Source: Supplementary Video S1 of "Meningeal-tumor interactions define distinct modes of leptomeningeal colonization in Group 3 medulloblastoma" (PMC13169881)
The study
The authors grow human medulloblastoma lines, which are kept as suspension cells or neurospheres, together with primary human meningeal cells (HMC, leptomeningeal fibroblasts), as a reduced model of the surface on which tumor cells settle in the cerebrospinal fluid space.

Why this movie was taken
It is one of four long-term live-cell recordings of tumor-HMC co-cultures. HMC are first grown as an adherent layer, then the medium is replaced with serum-free, growth-factor-free DMEM/F12 containing tumor cells. Four lines were studied (D425, MED411, MED2112, CHLA-01-MED); the file does not say which is shown, and D425, listed first, is only a guess. Single panel, grayscale transmitted light from an Incucyte imager, with no fluorescent marker. The printed clock runs from 0 to 8 days, about 4 h per frame (inferred from the frame count). Scale bar 400 µm; field 1.51 x 1.10 mm.

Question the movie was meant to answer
How do the tumor cells and the meningeal cell layer behave and interact over days of co-culture?

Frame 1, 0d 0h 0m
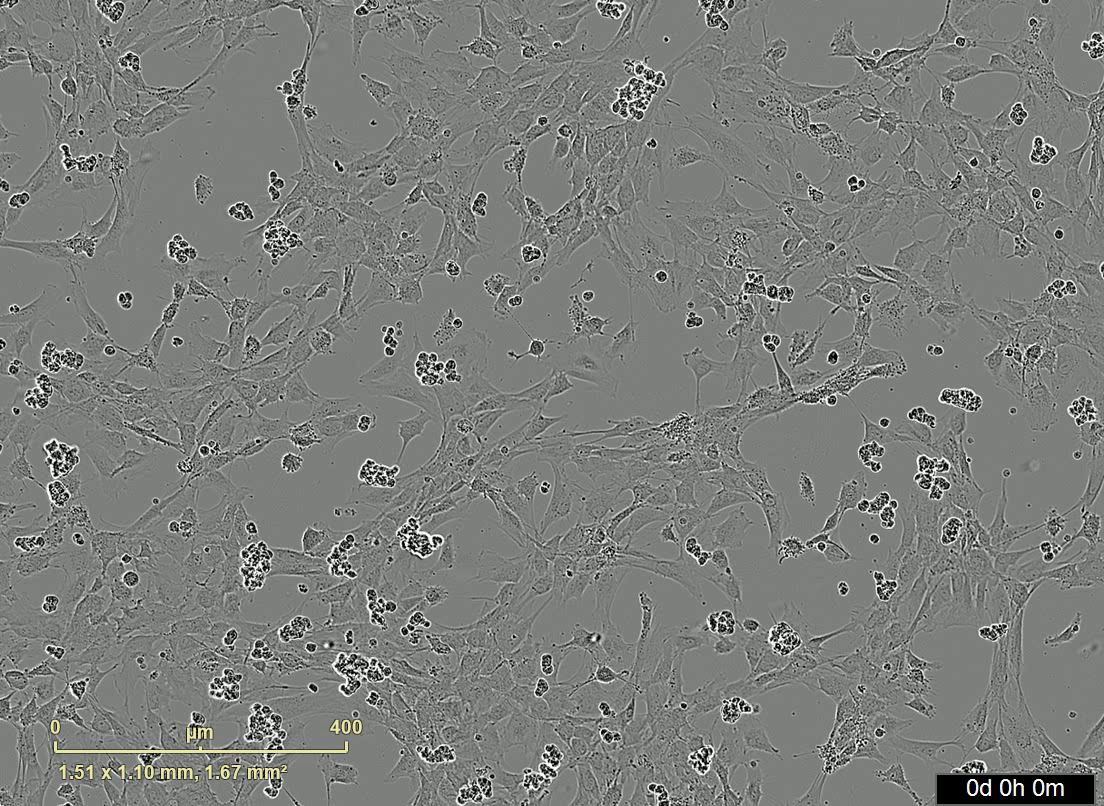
Two human cell populations have just been brought together. The meningeal fibroblasts (HMC) form the adherent layer: they are flat, polygonal to spindle-shaped, and spread thinly enough to give little contrast. They line up in strands and patches with bare substrate between them, so the layer is not confluent. Fibroblasts like these normally hold on through integrin adhesions, pull on their neighbours with actomyosin, and deposit matrix, which is how they form the leptomeningeal lining.

The medulloblastoma cells are round, refractile and about 10-15 µm wide. They sit singly, in short chains, or in grape-like clumps up to roughly 60 µm across, over both HMC and gaps. Clumping fits lines kept in suspension, whose cells stick to each other more readily than to plastic. None is clearly spread, but a single frame cannot show whether they are attached or merely settled.

Serum and growth factors have been withdrawn, so survival and growth must rest on the cells' own signals, each other, and the basal medium. The recording asks whether tumor cells anchor to and grow on HMC, and whether the layer holds up. Some HMC are already granular, with shrunken, spiky outlines, probably stressed or retracting; most remain well spread.

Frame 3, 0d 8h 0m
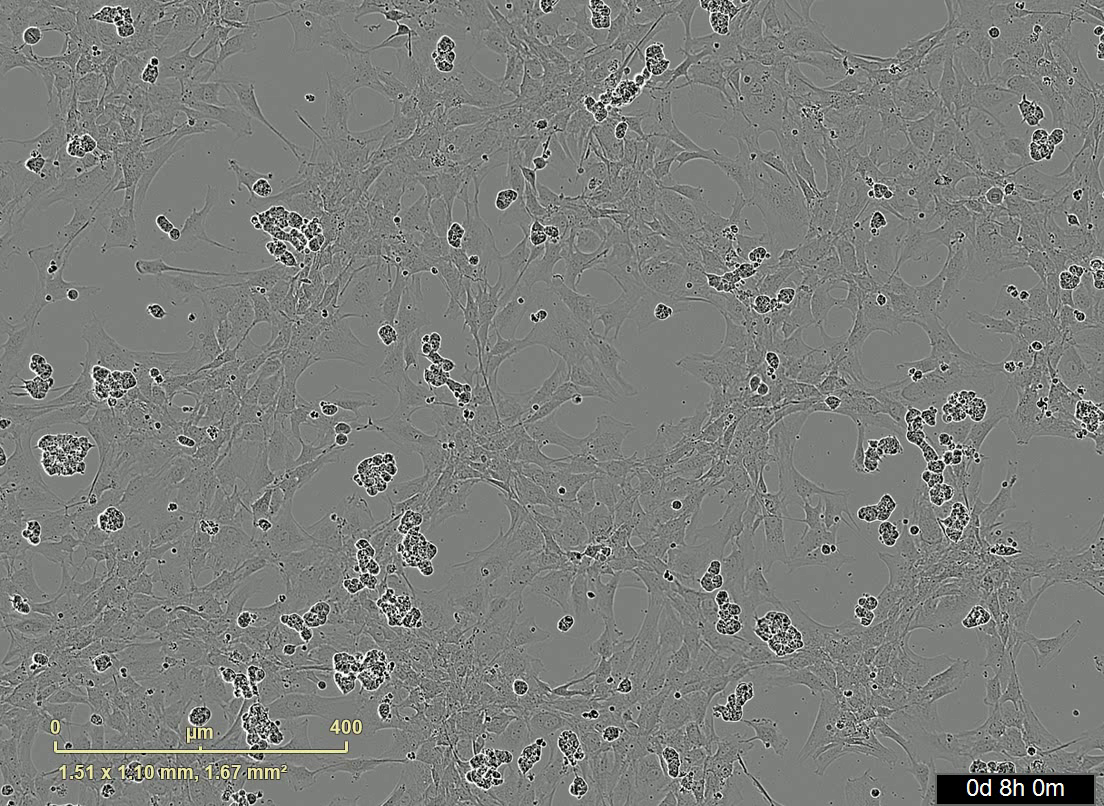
The meningeal fibroblasts are re-spreading, not failing: within the first 4 h, and more slowly afterwards, the shrunken, granular cells flatten into broad, faint sheets and the bare gaps narrow. This corrects my suggestion of stress or retraction, which was probably a short-lived response to the medium change. Fresh lamellipodia and integrin adhesions, perhaps on matrix the HMC laid down earlier, would allow spreading without serum. The remaining gaps have smooth, concave rims, as expected where cells pull on one another with actomyosin, so the layer is still incomplete.

The medulloblastoma cells stay round and gather into fewer, more compact clumps, some about 70 µm wide. Cadherin-type adhesion is a plausible cause. Several clumps moved or disappeared in the first 4 h, showing that early attachment was loose; most large ones then held position, in gaps as well as on HMC, so a preference for fibroblasts is not yet evident. Clump enlargement this early probably reflects merging more than division.

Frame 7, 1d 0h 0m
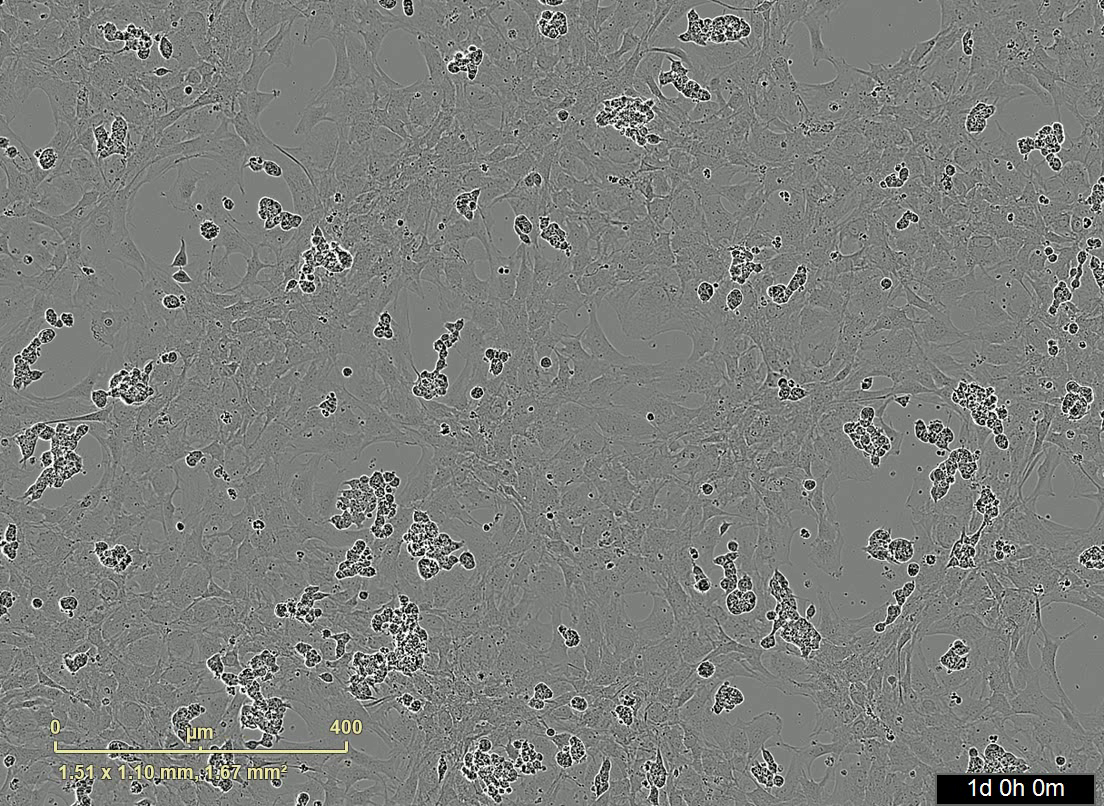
The medulloblastoma clumps are shifting from loosely settled balls to anchored, deformable colonies. Between 8 h and 24 h they lose their round outlines and become angular, with tapered corners. The compact clump in a gap on the left roughly doubles its length and stretches to the fibroblast strand at the gap's rim. This suggests that its outer cells gripped substrate or HMC and pulled, probably through integrins and actomyosin, while cell-cell adhesion held the clump together. Since it began deforming within the gap, contact with HMC was not required.

Neighbouring clumps also creep tens of micrometres and join, most clearly at lower left, so my account of steady compaction and fixed positions no longer holds. Merging alone would leave the total tumor cover unchanged, yet it rises by about a quarter over these 16 h. Flattening, late settling or division must therefore add to it, and I cannot separate them at 4 h spacing.

The HMC keep spreading without serum, closing several gaps into a thinner, more continuous sheet; bare substrate falls from roughly 11% to 4% of the field. The layer beneath and around the colonies shows no obvious retraction or clearing, so there is no sign yet that tumor cells damage it.

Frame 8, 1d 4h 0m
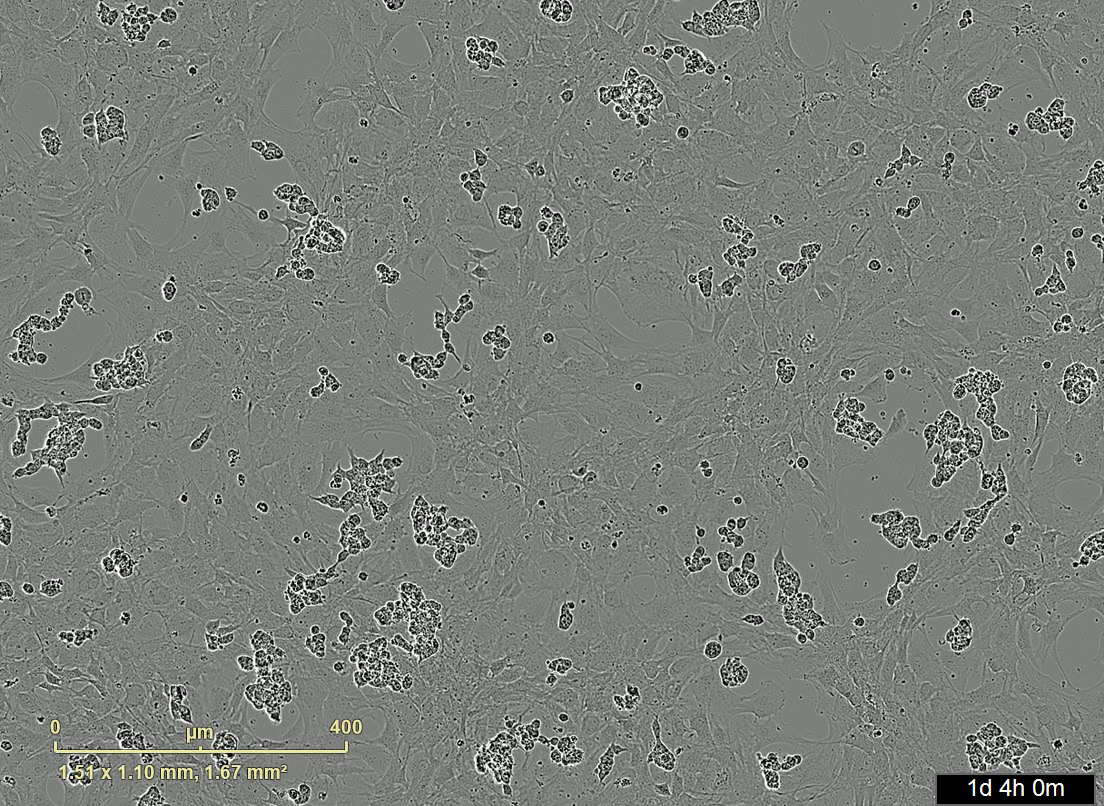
The medulloblastoma colonies are now actively probing and pulling on their surroundings, with their outer cells behaving differently from the cells inside. Over these 4 h, the colony beside the central-left gap changes from a lobed clump to a star shape. Its peripheral cells send out pointed processes while its core stays packed. Actin-driven protrusion and integrin grip at the edge, balanced by cell-cell adhesion within, would produce this form. Just below it, two separate clumps become linked by a thin file of elongated cells, and near the right-hand gap several clumps draw into one larger colony, so cell movement and merging still explain most of the enlargement.

Anchorage is uneven and reversible: other colonies stay round, and at lower left a side arm that had joined a colony is no longer connected to it. "Anchored" in my last note was therefore too general.

The HMC sheet changes little, with no clear clearing beneath the colonies, and its larger gaps persist.

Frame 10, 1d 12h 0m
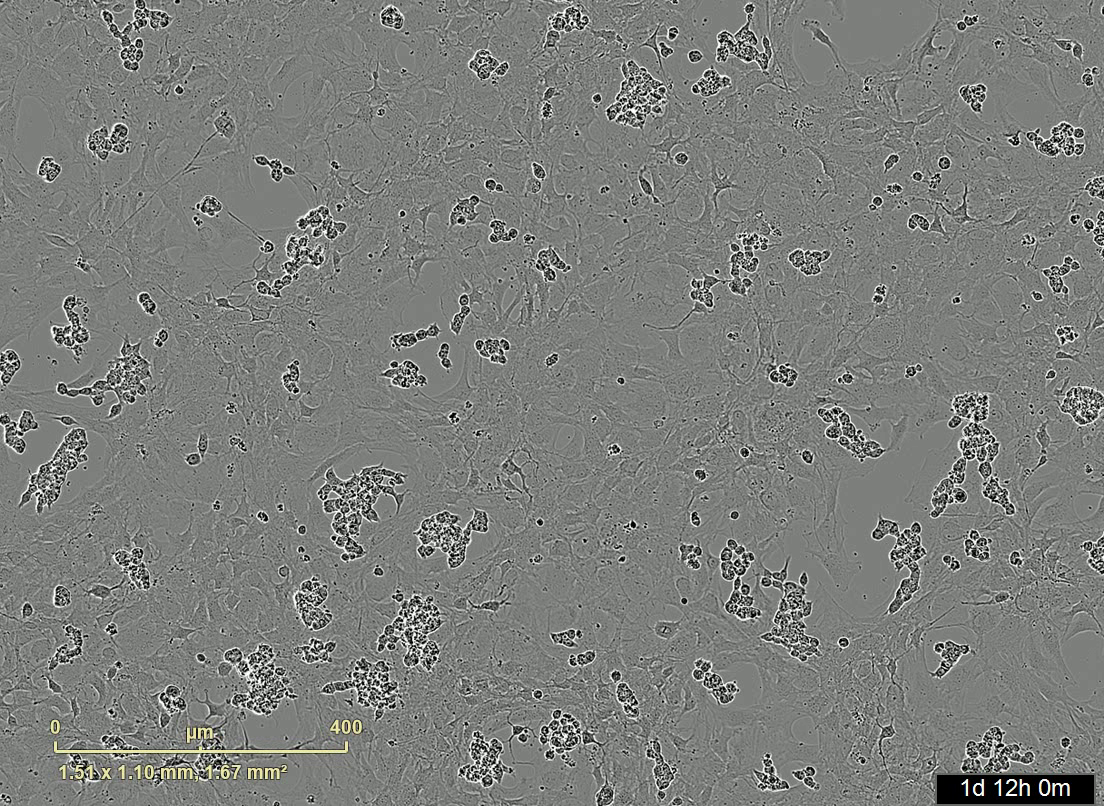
The medulloblastoma colonies are remodelling by exchanging and rearranging cells, as both cohesion and traction act on them. The thin file linking two central-left clumps is gone within 4 h. The upper clump then fuses with the star-shaped colony, while the lower one rounds into a compact mass, probably as cell-cell adhesion and cortical tension pull it back in. In the left gap, the colony loses its side arm and draws into an elongated body, with pointed cells still at one end. Beside the right-hand gap, the large colony splits into two legs, and smaller clumps nearby join into a chain. Such shuffling conserves cells, yet total tumor cover is about a tenth larger than at 1d 4h, so flattening, settling or division is still adding to it.

Some HMC now look less spread: more dark, stellate or spindly cells with thin branching processes stand out, several far from any large colony. Local retraction after serum withdrawal is a likely cause, although a tumor-derived factor, or tumor cells spreading out, could look similar. My picture of steady HMC spreading therefore no longer fits everywhere, though most of the sheet remains flat.

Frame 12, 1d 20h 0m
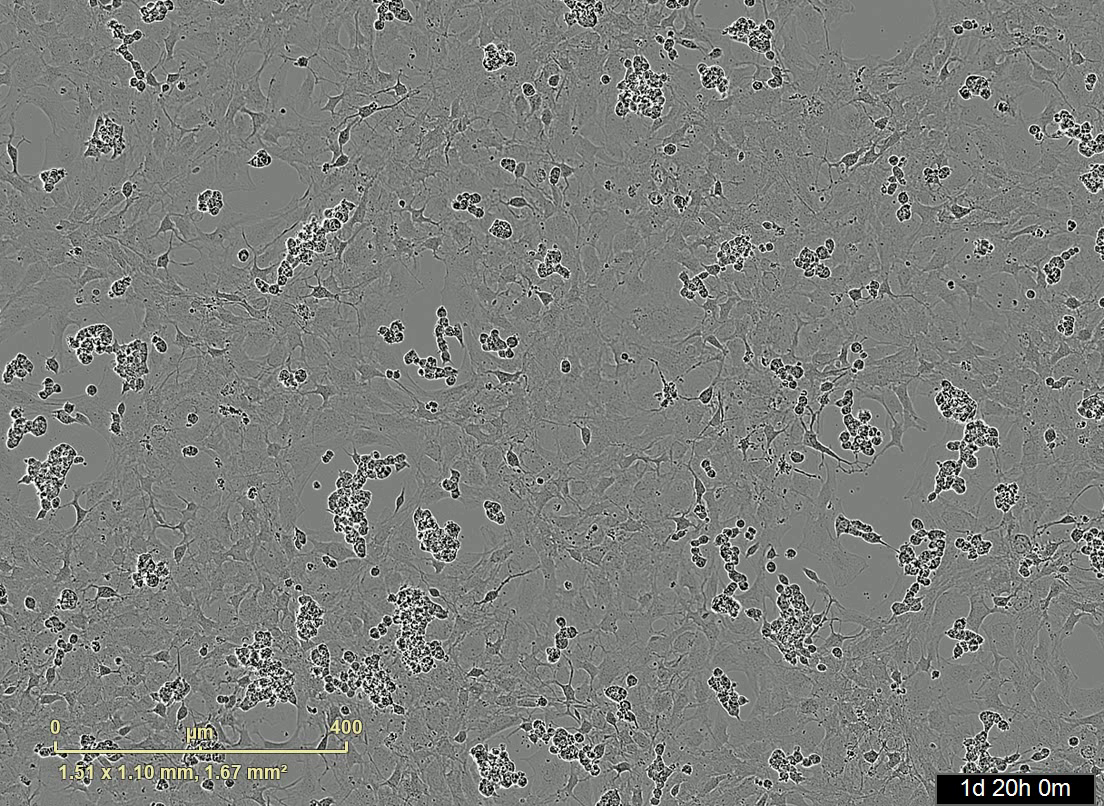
The medulloblastoma colonies are cycling between reaching out and pulling back, probably as actin-driven protrusion and brief integrin grip compete with cell-cell adhesion and cortical tension. In the first 4 h, the star-shaped colony by the central-left gap draws into a taut, straight-edged form. By 1d 20h it has lost its pointed left side and become a lumpy, elongated mass with one side arm. The colony above the left gap first lengthens its cell file, then loses it, and now touches a neighbouring clump. At the right-hand gap, a colony extends an arm over bare substrate; an elongated group there now looks separate, so colonies can probably shed cohesive groups as well as merge. Cell cover rises further, but the dark cells now contribute to it, so tumor growth cannot be judged from it here.

Dark, spindly or branched cells are now more widespread, including long ones curving around a colony near the right-hand gap. Retracting HMC remain likely, but spread tumor cells are possible without a marker. Most of the sheet persists, without consistent clearing around colonies.

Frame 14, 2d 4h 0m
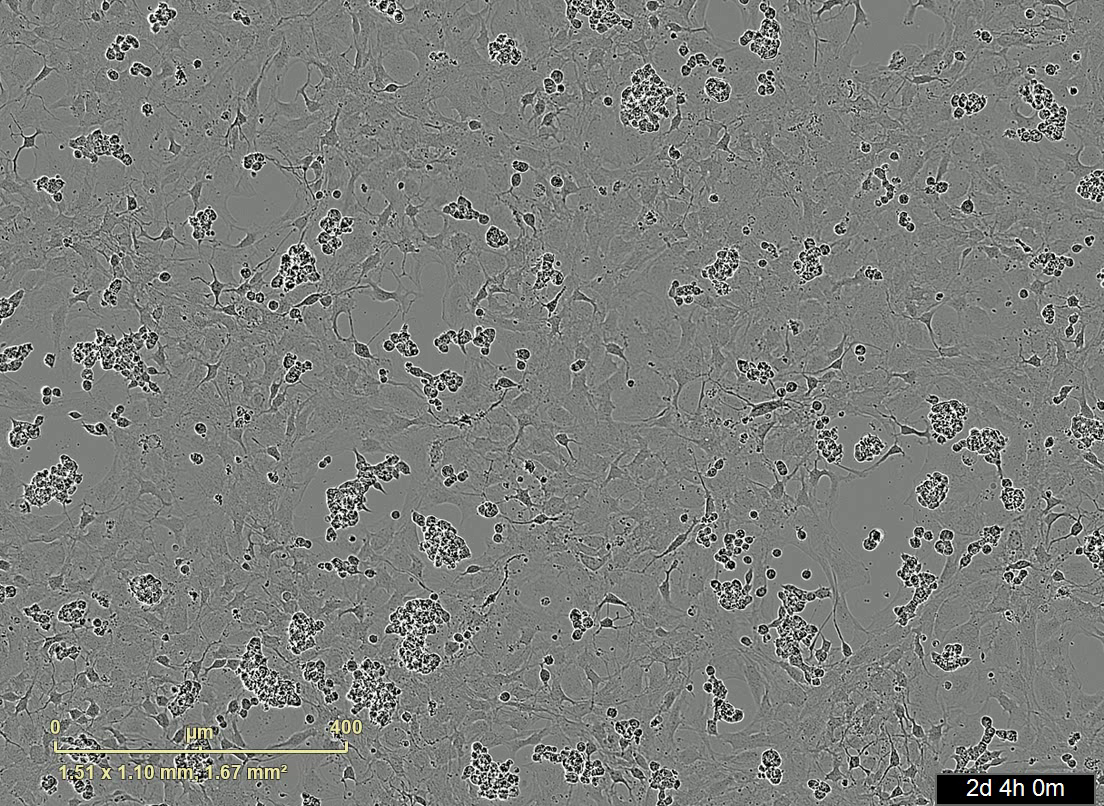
The medulloblastoma colonies are now breaking into compact units as well as merging, probably because cell-cell adhesion and cortical tension overcome weak bridges and poorly gripped arms. In the right-hand gap, the long colony's lower leg separates within 4 h and rounds up on bare substrate, and by 2d 4h the remainder is two clumps. The elongated group nearby also rounds up, so its spread shape was reversible. The colony file above the left gap draws into a thick mass, then divides in two. Compaction is not universal: the two-lobed colony in the left gap fuses and becomes looser and more ragged. The dark cells again blur any estimate of tumor cover, so division remains hidden.

Dark stellate and long-process cells become more numerous, notably at upper and lower left. Retraction of HMC without serum still fits, although small tapered cells in the left gap, lying among tumor cells, are probably spread tumor cells. The thin sheet persists beneath most colonies.

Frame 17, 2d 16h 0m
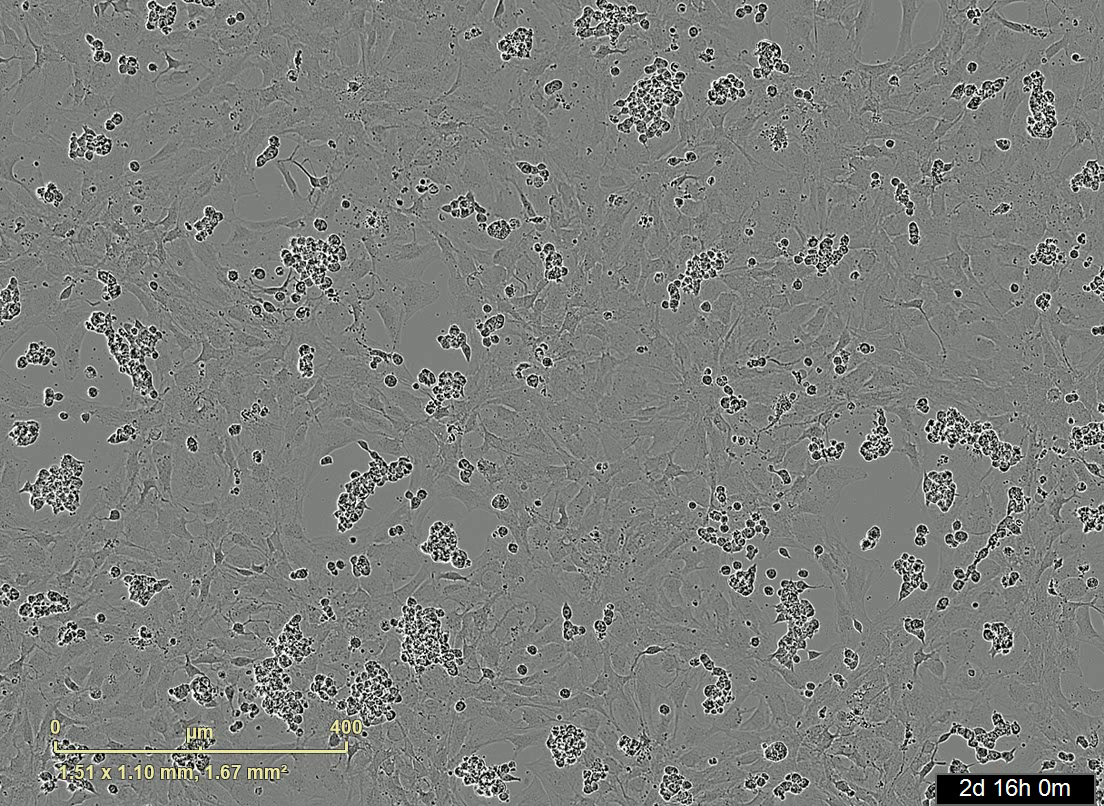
The meningeal layer is recovering its spread state. The dark stellate and long-process cells, still common after the first 4 h, become much scarcer over the next 8 h, most clearly at left and lower left, where broad, faint cells now form a smoother sheet. Most were therefore probably HMC that retracted and then re-spread through new lamellipodia and adhesions, so my picture of mounting retraction from serum withdrawal no longer fits. Some may instead have died or rounded up: granular patches remain, and individual fates cannot be traced at 4 h spacing. The larger gaps persist.

The medulloblastoma colonies now mainly merge. The two clumps above the left gap join into a file, then compact into one mass, consistent with cell-cell adhesion overcoming weak grip. At lower left, a small colony creeps onto its larger neighbour, and two clumps beside the right-hand gap fuse within 4 h and stay joined. Clear net growth is still not evident, and HMC show no consistent clearing around colonies.

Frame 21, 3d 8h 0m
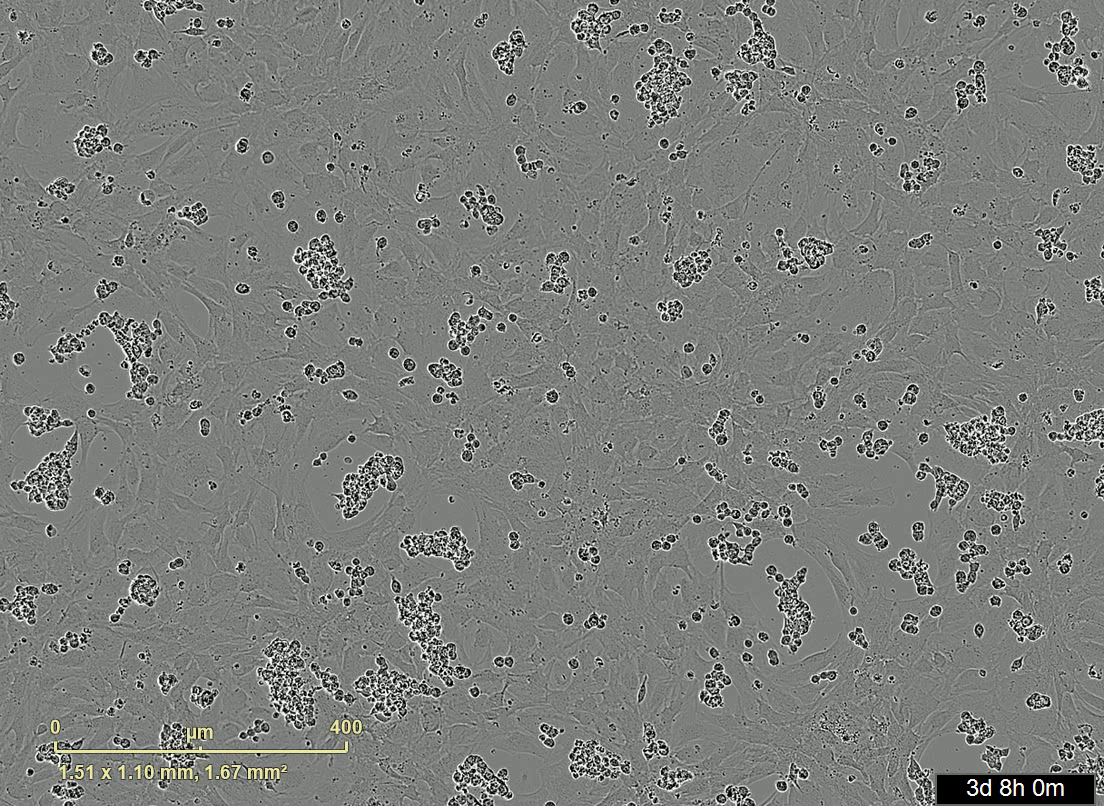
The meningeal layer has completed most of its recovery. A few dark, branched HMC still stand out 4 h in, but they are scarce by 3d 0h, and broad, faint cells dominate through 3d 8h. This strengthens the case for reversible retraction, probably reversed by new adhesions, possibly on HMC-made matrix. The larger gaps narrow, with bare substrate falling to about 1% of the field, but they do not close, so the layer is still not confluent.

The medulloblastoma colonies now form networks without fully coalescing. At lower left, cell chains connect three neighbouring large colonies from about 3d 4h, while the upper one lengthens into a column. In the left gap, a rounded colony grows a tapered tip toward the gap's rim by 3d 0h, is blunt again at 3d 4h, and by 3d 8h reaches out in a thin neck that touches a clump at the rim, suggesting that grip is released and renewed rather than held. Elsewhere cohesion wins: the angular clump between the left and central-left gaps rounds within 4 h and stays round, and the cell file near the right-hand gap breaks up into clumps. Net growth remains unclear, and HMC are not consistently cleared around colonies.

